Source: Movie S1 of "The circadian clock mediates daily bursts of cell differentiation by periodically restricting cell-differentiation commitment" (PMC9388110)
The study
The authors follow the cell-intrinsic circadian clock and fat-cell differentiation together, live, in single cultured OP9 preadipocytes, to ask whether and how a daily clock can influence a differentiation process that takes several days.

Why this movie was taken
It shows the dual-reporter cell line under the standard differentiation stimulus, 100 nM rosiglitazone (a PPARG agonist), added at time 0. Cells were plated at high density to limit proliferation. The same field is shown in three panels. Left, cyan: H2B-mTurquoise, a nuclear marker used for tracking cells and detecting divisions. Middle, yellow: citrine fused to endogenous PPARG, the master regulator of adipogenesis; brightness reports PPARG protein level. Right, red: Rev-Erbα-mScarlet, a circadian clock reporter. Widefield imaging, 10× objective. The printed clock runs from -24 h to 95 h relative to rosiglitazone, about 1 h per movie frame (120 frames). Scale bar 100 µm (printed as "uM").

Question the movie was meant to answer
How do the PPARG signal, the clock reporter and the nuclei of individual cells behave over time, before and after rosiglitazone, and do cells divide?

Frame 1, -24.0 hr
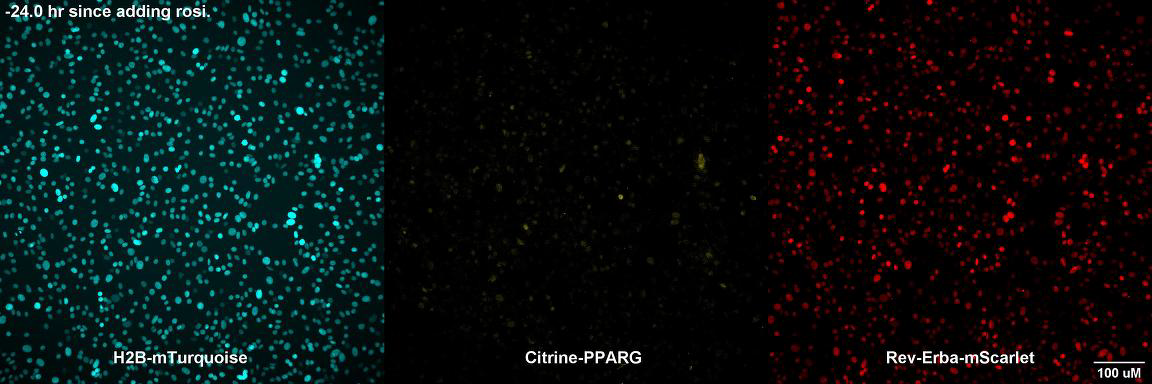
These OP9 preadipocytes are committed fat-cell precursors that carry two regulatory circuits in the same nucleus. One is the circadian clock: from other work, CLOCK–BMAL1 drives Rev-Erbα, which represses Bmal1, giving a roughly 24 h cycle that the mScarlet reporter follows. The other is the adipogenic switch: PPARG and partners such as C/EBPα reinforce each other, so a cell that passes a threshold stays differentiated. Rosiglitazone will activate PPARG directly in 24 h, letting the authors ask whether the daily rhythm gates a commitment that takes days.

For now the cells are undifferentiated. Citrine-PPARG is barely above background in most nuclei, as expected with the feedback loop not engaged. A few nuclei are brighter, but the most conspicuous patch is a clump bright in all three channels, so it probably reflects piled-up cells rather than early commitment. Rev-Erbα is already strong in many nuclei and weak in others, which could mean different clock phases or different reporter levels; one time point cannot separate them. H2B shows a crowded layer with some gaps, mostly compact oval nuclei and a few large ones, possibly with extra DNA. Some close, bright pairs may be recent daughters, but no division can be confirmed yet.

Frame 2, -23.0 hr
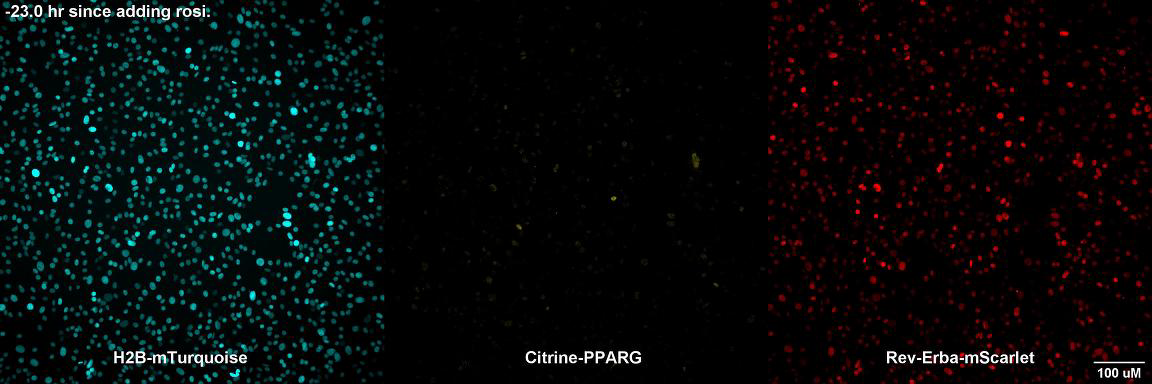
At least one of these preadipocytes is now dividing. In the upper part of the layer, what was a rounded interphase nucleus an hour ago has condensed into a short, bright H2B bar, as expected for chromosomes aligned on a metaphase plate seen edge-on. Plating at high density therefore limits proliferation without abolishing it, probably because some cells were already past the point where contact inhibition could hold them in G1. Several tight, bright pairs stay together over the hour, which fits recent daughters, though their divisions were not seen.

Neither circuit shows a clear change of state. Citrine-PPARG and Rev-Erbα both look weaker in most nuclei, but H2B and its background dim too, so this is more likely an imaging change than synchronized PPARG loss or clock decline. PPARG remains detectable in only a few nuclei and the clump, and Rev-Erbα remains uneven between cells. The field shifts as a whole, so it says nothing about migration.

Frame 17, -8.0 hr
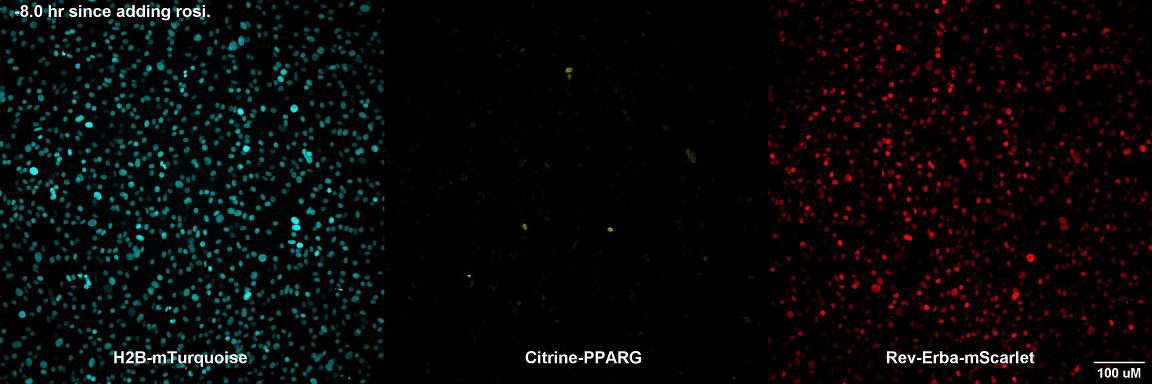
The clocks of these preadipocytes are running largely in step, even without an adipogenic stimulus. Rev-Erbα falls in most nuclei to a trough near -15 h, then climbs again until the majority are bright by -8 h. H2B stays nearly steady from about -20 h, so this is not a change in illumination or focus. From other work, PER and CRY shut off CLOCK–BMAL1 and the short-lived Rev-Erbα protein decays; once PER and CRY are degraded, transcription resumes. Fresh medium at plating may have synchronized the cells. Synchrony is imperfect: some nuclei stay bright through the trough and others recover late.

Cells also keep dividing. The -23 h plate has parted into two small nuclei by -22 h, and between -20 and -14 h several more round nuclei condense for a single frame into a bright bar or a pair of parallel plates, with two small nuclei an hour later. High density has therefore not yet stopped the cycle.

Citrine-PPARG shows no matching population-wide rise, so a clock upswing alone does not engage the feedback loop here. A few isolated bright spots come up, including a compact cluster with small, bright H2B nuclei, which could be rounded or dying cells rather than early adipocytes.

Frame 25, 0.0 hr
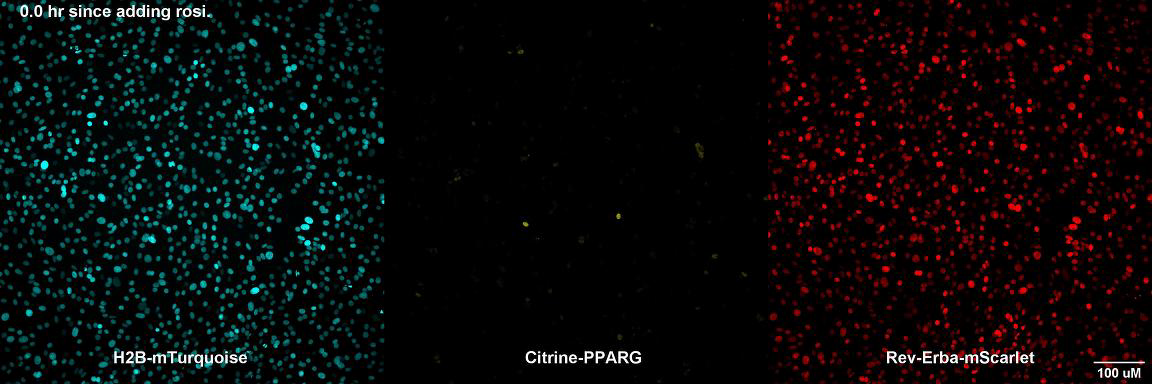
These preadipocytes receive rosiglitazone just after their shared clock peak. Rev-Erbα keeps rising in most nuclei to a maximum around -4 to -2 h, then starts to ease by 0 h while H2B stays roughly steady. A trough near -15 h and a peak some 12 h later fit a period of about one day. From other work, PER and CRY probably now accumulate and shut down CLOCK–BMAL1 drive.

Individual cells differ in phase. One large nucleus, already very bright at -8 h, stays bright through -3 h and is dim by 0 h, whereas a nearby pair is faint at first, brightens by -5 h and is still strong at 0 h. Cells will therefore meet the drug at somewhat different clock phases.

Some are still dividing as the drug approaches. One nucleus condenses at -7 h and two more at -3 h; each is replaced an hour later by a pair of small nuclei.

Citrine-PPARG stays near background through this peak. Of two compact spots that persist, one coincides with a nucleus, so it could be a cell with unusually high PPARG; the other has no bright nucleus beneath it and is probably not nuclear PPARG. Other spots vanish within hours, favouring dying cells or debris over commitment. No rosiglitazone response is visible yet.

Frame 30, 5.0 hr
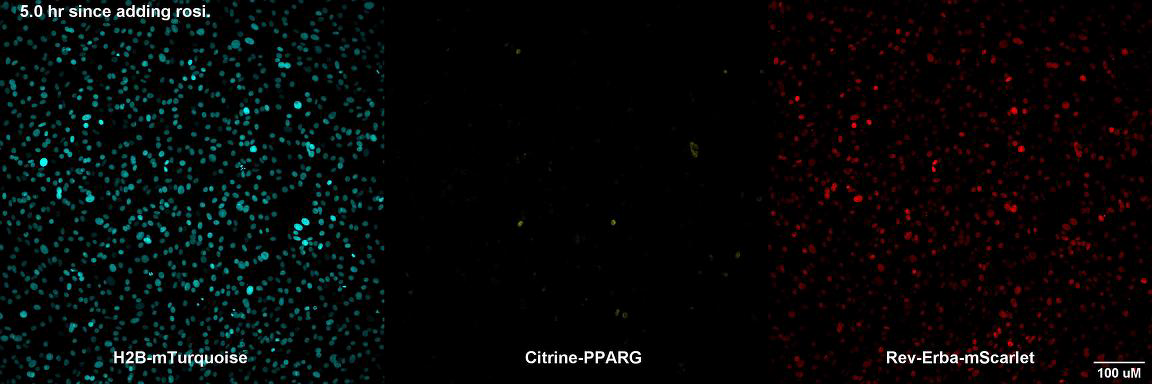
The clocks of most preadipocytes now move into their falling phase. Rev-Erbα declines hour by hour from 0 h, and by 5 h most nuclei are dim. Part of the first hour's drop is probably imaging, because H2B steps down by about a tenth right after drug addition, but H2B then holds steady while Rev-Erbα keeps falling to less than half of its 0 h level. The fall had begun before rosiglitazone could act and comes about a day after the earlier decline from -24 h, so the drug need not be its cause, although without an untreated field a contribution cannot be excluded. PER and CRY repression together with rapid reporter turnover probably drives it.

Some cells lag: a small group of neighbours stays bright to 5 h, and one large nucleus holds until about 4 h before easing. They may be later in phase or express more reporter.

Citrine-PPARG shows no population-wide rise. Rosiglitazone activates existing PPARG protein, but here that protein is scarce, and feedback-driven accumulation probably takes longer. The two persistent compact spots dim a little but remain.

Rosiglitazone has not stopped the cell cycle within 5 h: at 3 to 4 h several nuclei condense into a bar or two parallel plates and separate into small daughters an hour later. Another bright nucleus becomes a short chain of small pieces, possibly a dying cell.

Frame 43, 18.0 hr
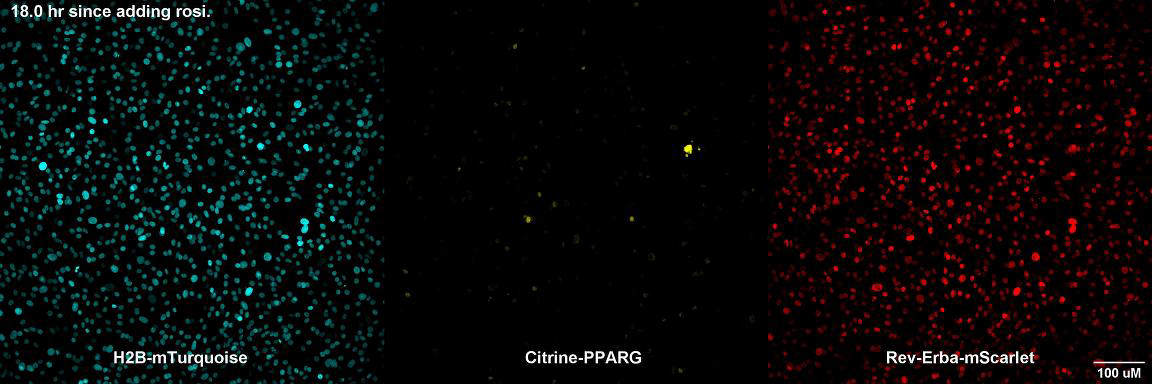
The preadipocyte clocks complete another turnover after rosiglitazone. Rev-Erbα decays to a trough near 10–11 h, recovers in scattered nuclei by 12 h, then rises quickly in most cells from 14 to 18 h, while H2B stays roughly steady. This trough comes about 25 to 26 h after the one near -15 h, so the drug has not visibly stopped the rhythm or grossly shifted it. Renewed CLOCK–BMAL1 drive after PER and CRY loss probably explains the rise. Phases still differ: one nucleus is bright by 12 h, well ahead of its neighbours. The fragmented object seen at 5 h stays bright through the trough and compacts, as expected of a dying cell no longer cycling.

Divisions continue in the first half of this interval. Between 5 and 14 h at least ten nuclei condense and split into pairs of small nuclei, the last clear ones at 13 and 14 h; none is seen after that to 18 h. In other OP9 work, PPARG raises p21 and halts the cycle in G1 (PMC8198760), so this may be early exit, although crowding could act alone.

Citrine-PPARG remains near background in most cells, with a few more faint nuclei from about 16 h. One cell with a faint ring of signal collapses into a very bright body with satellite specks at 16–18 h. This abrupt change more likely reflects death and autofluorescence than PPARG induction.

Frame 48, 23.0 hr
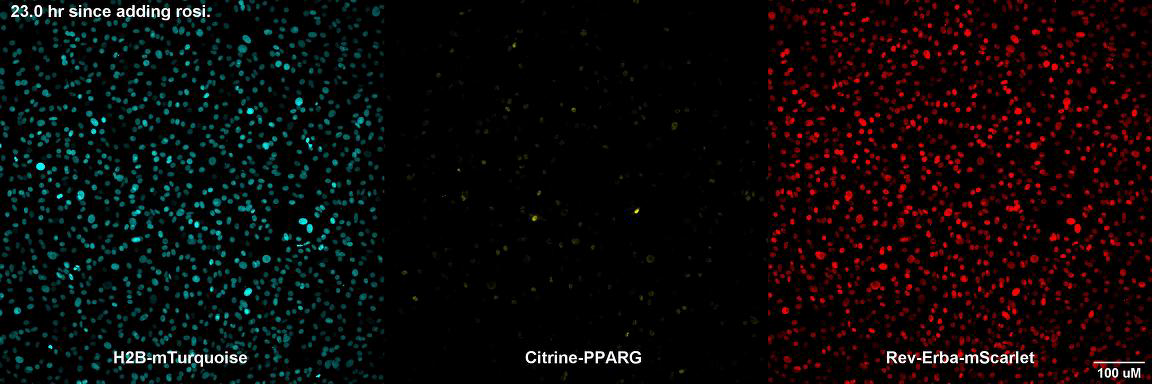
The preadipocytes now reach the next crest of their shared clock, on rosiglitazone. Rev-Erbα climbs fastest from 18 to about 21 h as nuclei that were still dim catch up with the early risers, then gains little to 23 h, while H2B stays steady. CLOCK–BMAL1 drive is probably near its maximum, with reporter synthesis and decay close to balance. If this is the crest, it falls about 26 h after the one near -4 to -3 h, so the rhythm continues with a roughly daily period. A few nuclei remain dim, from lagging phase or low reporter expression.

Citrine-PPARG becomes faintly visible in more scattered nuclei by 22–23 h. This may be the first slow PPARG accumulation under the drug, but it is still weak and patchy, so the feedback loop does not appear engaged. Its overlap with the clock's rise does not establish a causal link. The very bright body disappears between 19 and 20 h, supporting a dying cell that detached. No division can be confirmed.

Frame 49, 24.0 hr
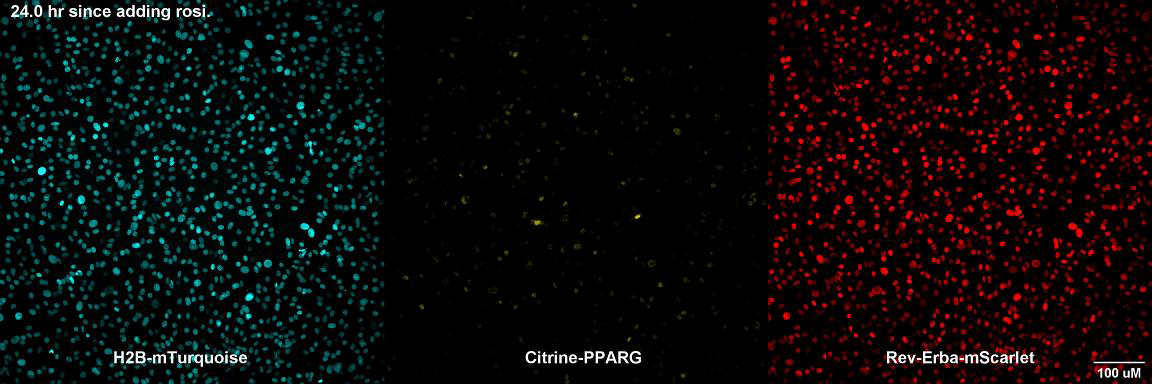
One full day into rosiglitazone, the preadipocyte clocks are holding near their crest. Rev-Erbα stays high in most nuclei, and the large bright nuclei, including a touching pair, keep their signal from 23 to 24 h. This supports the plateau suggested at 23 h: reporter synthesis and decay are probably close to balance, and PER and CRY repression has not yet produced a visible population-wide fall. The few dim nuclei remain dim. H2B and its background brighten for this frame, by several per cent in the nuclei, and the field shifts, as if the plate had been handled; a slight clock decline could therefore be masked.

Citrine-PPARG is faint but perceptible in scattered nuclei and clearer than an hour ago. Its gain is larger than that of H2B, so brighter imaging explains only part of it, but one hour cannot establish accumulation. Only about one nucleus in ten stands out from the rest, so there is no sign that the feedback loop has engaged across the layer. The two brightest PPARG spots persist; one lies on a compact nucleus, while the other has no bright nucleus beneath it. No division can be confirmed.

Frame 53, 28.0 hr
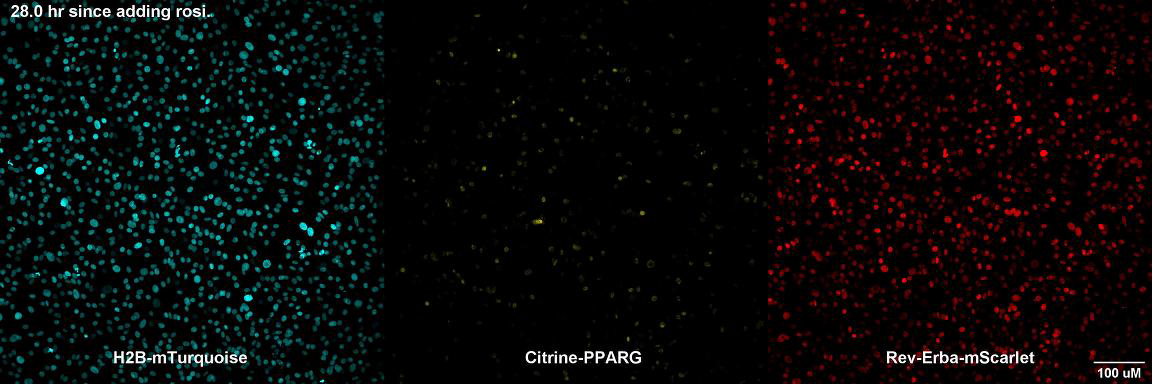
The preadipocyte clocks leave their crest and enter the falling phase again. Rev-Erbα eases slightly by 25 h, is clearly lower in most nuclei by 26 h and keeps dropping to 28 h, while H2B holds steady from 25 h. The plateau was therefore the true crest. A similar decline began near 0 h, and its return about a day later strengthens the view that the earlier fall was mainly clock-driven rather than a drug effect. PER and CRY repression probably now outpaces new synthesis, so short-lived reporter protein drains away over hours. The fall is not uniform: several large nuclei dim visibly, while scattered cells stay bright to 28 h, either later in phase or starting from more reporter.

Citrine-PPARG does not follow Rev-Erbα down, but its gain slows. After roughly doubling during the clock's rise from 18 to 23 h, it adds only about a tenth in nuclei from 24 to 28 h. Protein already made is probably kept while new accumulation is weaker, and the signal is still too faint to say whether the clock is responsible. One of the two brightest spots dims, but it stays visible and a few hours cannot decide its fate. No division can be confirmed.

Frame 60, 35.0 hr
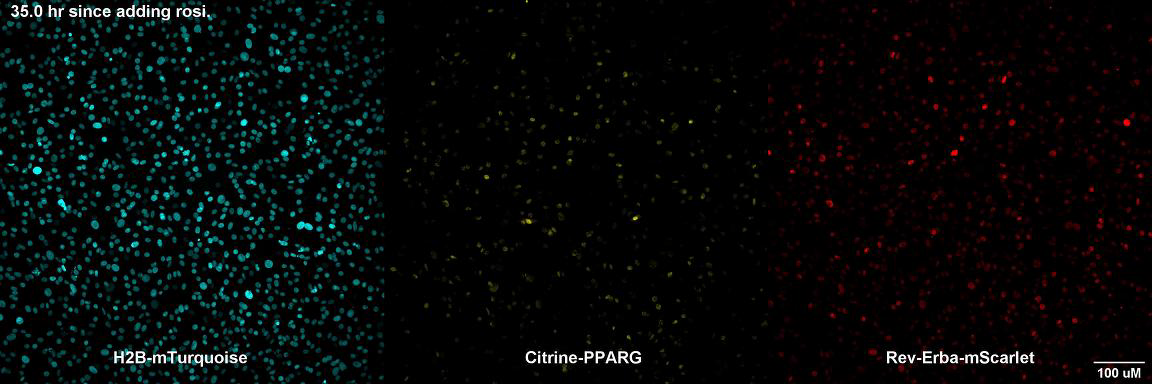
The preadipocyte clocks run down to their next trough while PPARG begins to accumulate in a minority of cells. Rev-Erbα falls fastest from 28 to about 32 h, then flattens, leaving most nuclei barely visible by 33 to 35 h. This low comes roughly 25 h after the one near 9 h, so the rhythm persists on rosiglitazone. Synthesis is probably still repressed by PER and CRY, with little reporter left to decay. A few nuclei stay bright, through late phase or high expression; one lobed object changes shape and compacts, so it may be a dying cell.

Citrine-PPARG moves the opposite way: more scattered nuclei become distinct, and some gain signal. H2B is only slightly brighter, so focus is unlikely to explain it all. This strengthens the case for slow accumulation under the drug, probably through early positive feedback, but most cells remain low and commitment is unproven. The opposite trends alone do not show clock control. No division can be confirmed.

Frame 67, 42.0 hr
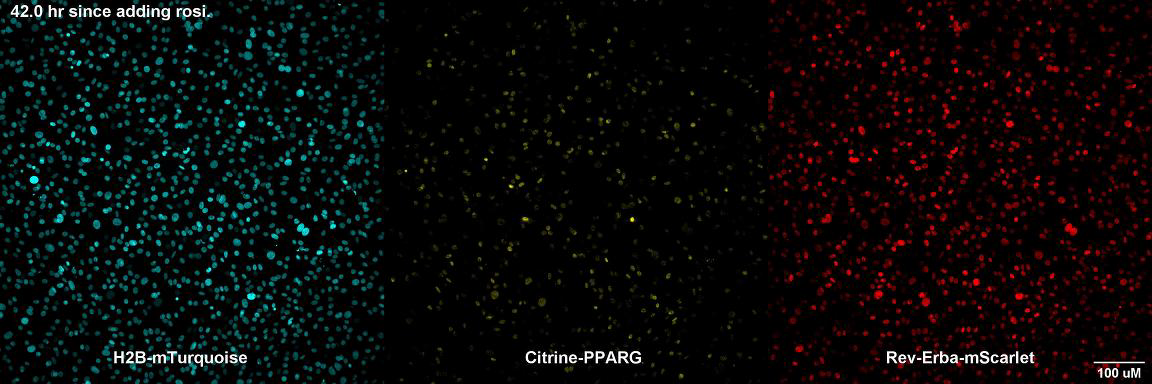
The preadipocyte clocks restart another cycle while PPARG accumulates faster in a minority of cells. Rev-Erbα stays low to about 36 h, recovers in scattered nuclei by 37–38 h, then climbs steeply across the layer from 40 to 42 h. H2B does not brighten, so illumination is not the cause. This rise comes roughly a day after the one at 14–18 h, and renewed CLOCK–BMAL1 drive probably underlies it. Large nuclei that recover early lead their dimmer neighbours, so phase or expression still differs between cells.

Citrine-PPARG rises alongside the clock. Its nuclear average grows by about two thirds in these 7 h, at roughly twice the hourly rate of the preceding falling phase, and nearly three nuclei in ten are now distinct. A simple inverse link to Rev-Erbα is therefore unlikely. Self-reinforcing feedback alone would also speed up with time, so this does not yet show that the clock helps. Most nuclei are still low, and the loop has not visibly engaged across the layer. The bright lobed object seen at 35 h splits into compact pieces by 38 to 39 h, supporting a dying cell. No division can be confirmed.

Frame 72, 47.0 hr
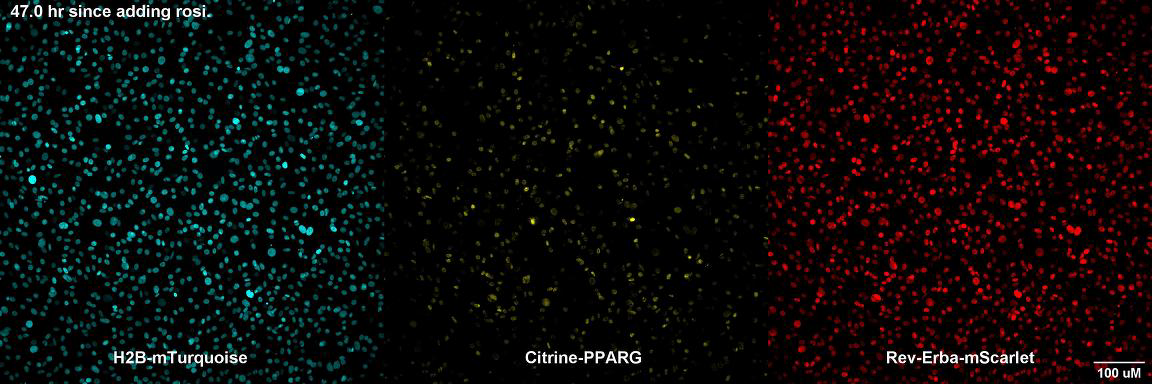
The preadipocyte clocks climb to another crest, their second full one on rosiglitazone. Rev-Erbα rises quickly from 42 to about 45 h as dim nuclei, including some large ones, catch up with early risers, then gains little by 47 h while H2B stays steady. This levelling comes about a day after the plateau at 21–24 h, so the drug has not visibly abolished the population rhythm. CLOCK–BMAL1 drive is probably near its maximum, with reporter synthesis and decay approaching balance. Dim nuclei persist among bright ones, from different phase or expression.

Citrine-PPARG gains faster than at any time so far: its nuclear average rises by more than a third in 5 h, and about four nuclei in ten are now distinct. The gain is not shared evenly. Among nuclei that already have PPARG, those whose own Rev-Erbα is rising gain about 7% per hour relative to H2B, whereas those whose Rev-Erbα is falling gain almost nothing. This suggests that accumulation depends on clock phase within single cells, though it is a correlation. A compact spot in the upper part of the layer brightens from 45 h; its shape leaves a dying cell as likely as commitment. No division can be confirmed.

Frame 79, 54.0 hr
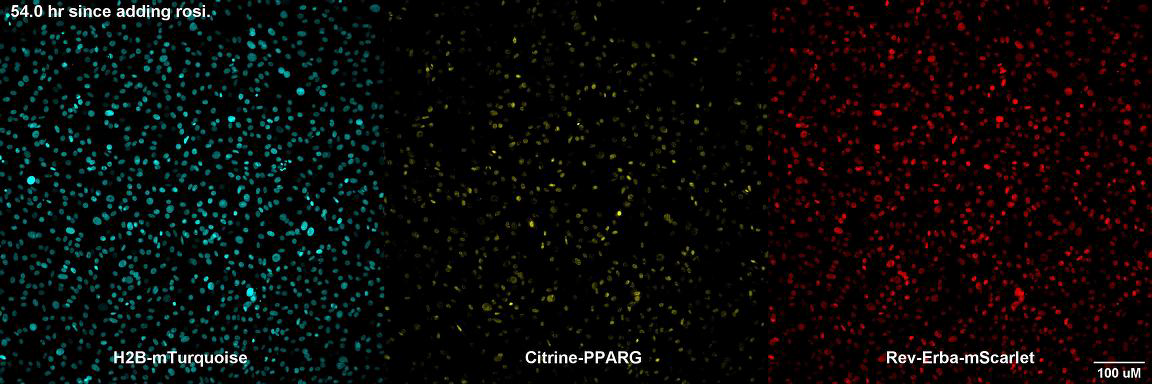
The preadipocyte clocks pass their second full crest on rosiglitazone and enter another falling phase, and PPARG accumulation stalls with them. Rev-Erbα stays high to about 48–49 h, eases by 50 h and is clearly lower in most nuclei by 52–54 h. H2B holds steady apart from a one-frame brightening at 48 h that suggests plate handling. The fall comes roughly a day after the one at 25–28 h, so PER and CRY repression is probably again outpacing reporter synthesis. Cells do not fall together: a touching pair of large nuclei, among the brightest at 47 h, is dim by 53–54 h, whereas a nearby clump and scattered small nuclei remain bright, from later phase or higher expression.

Citrine-PPARG does not fall with Rev-Erbα, but its build-up nearly stops. The layer gained more than a third from 42 to 47 h and gains only about a tenth from 49 to 54 h. Individual PPARG-positive nuclei are close to flat when their own Rev-Erbα is falling, while the minority still rising keep gaining. Production and decay are probably near balance during this phase. The handling at 48 h could contribute, but it would not explain why cells differ with their clock. The compact upper spot is soon lost, favouring a dying cell or debris. No division can be confirmed.

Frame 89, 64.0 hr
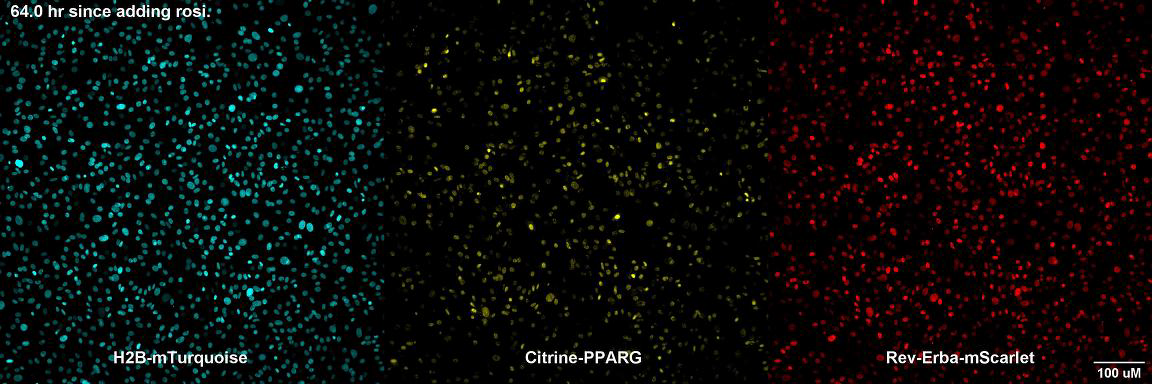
The preadipocyte clocks pass through another trough and restart, and PPARG accumulation resumes with them. Rev-Erbα falls further to a low near 58–59 h, then recovers from about 60–61 h and is strong in many nuclei by 64 h, with H2B roughly steady. This trough comes about a day after the one near 35 h but is only about half as deep in brightness, with roughly twice the signal left. The nuclei that stay visible tend to be those rich in PPARG: at 58 h the top quarter for PPARG carries about three times the Rev-Erbα of the bottom quarter. In other adipocyte work Rev-Erbα is a direct target of PPARG (cited in PMC4462032), which could raise its floor; cells drifting out of phase would also blunt the trough.

Citrine-PPARG changes little until about 57 h, then climbs again by nearly a third to 64 h, with the strongest gain in the middle of the layer. Cells whose own Rev-Erbα is rising gain most, and those still falling gain little. A daily pause and restart fits clock-dependent accumulation better than a steady drift upward. One bright nucleus right of centre persists for the whole 10 h, so it is probably a high-PPARG cell. Irreversible commitment is unproven, and no division can be confirmed.

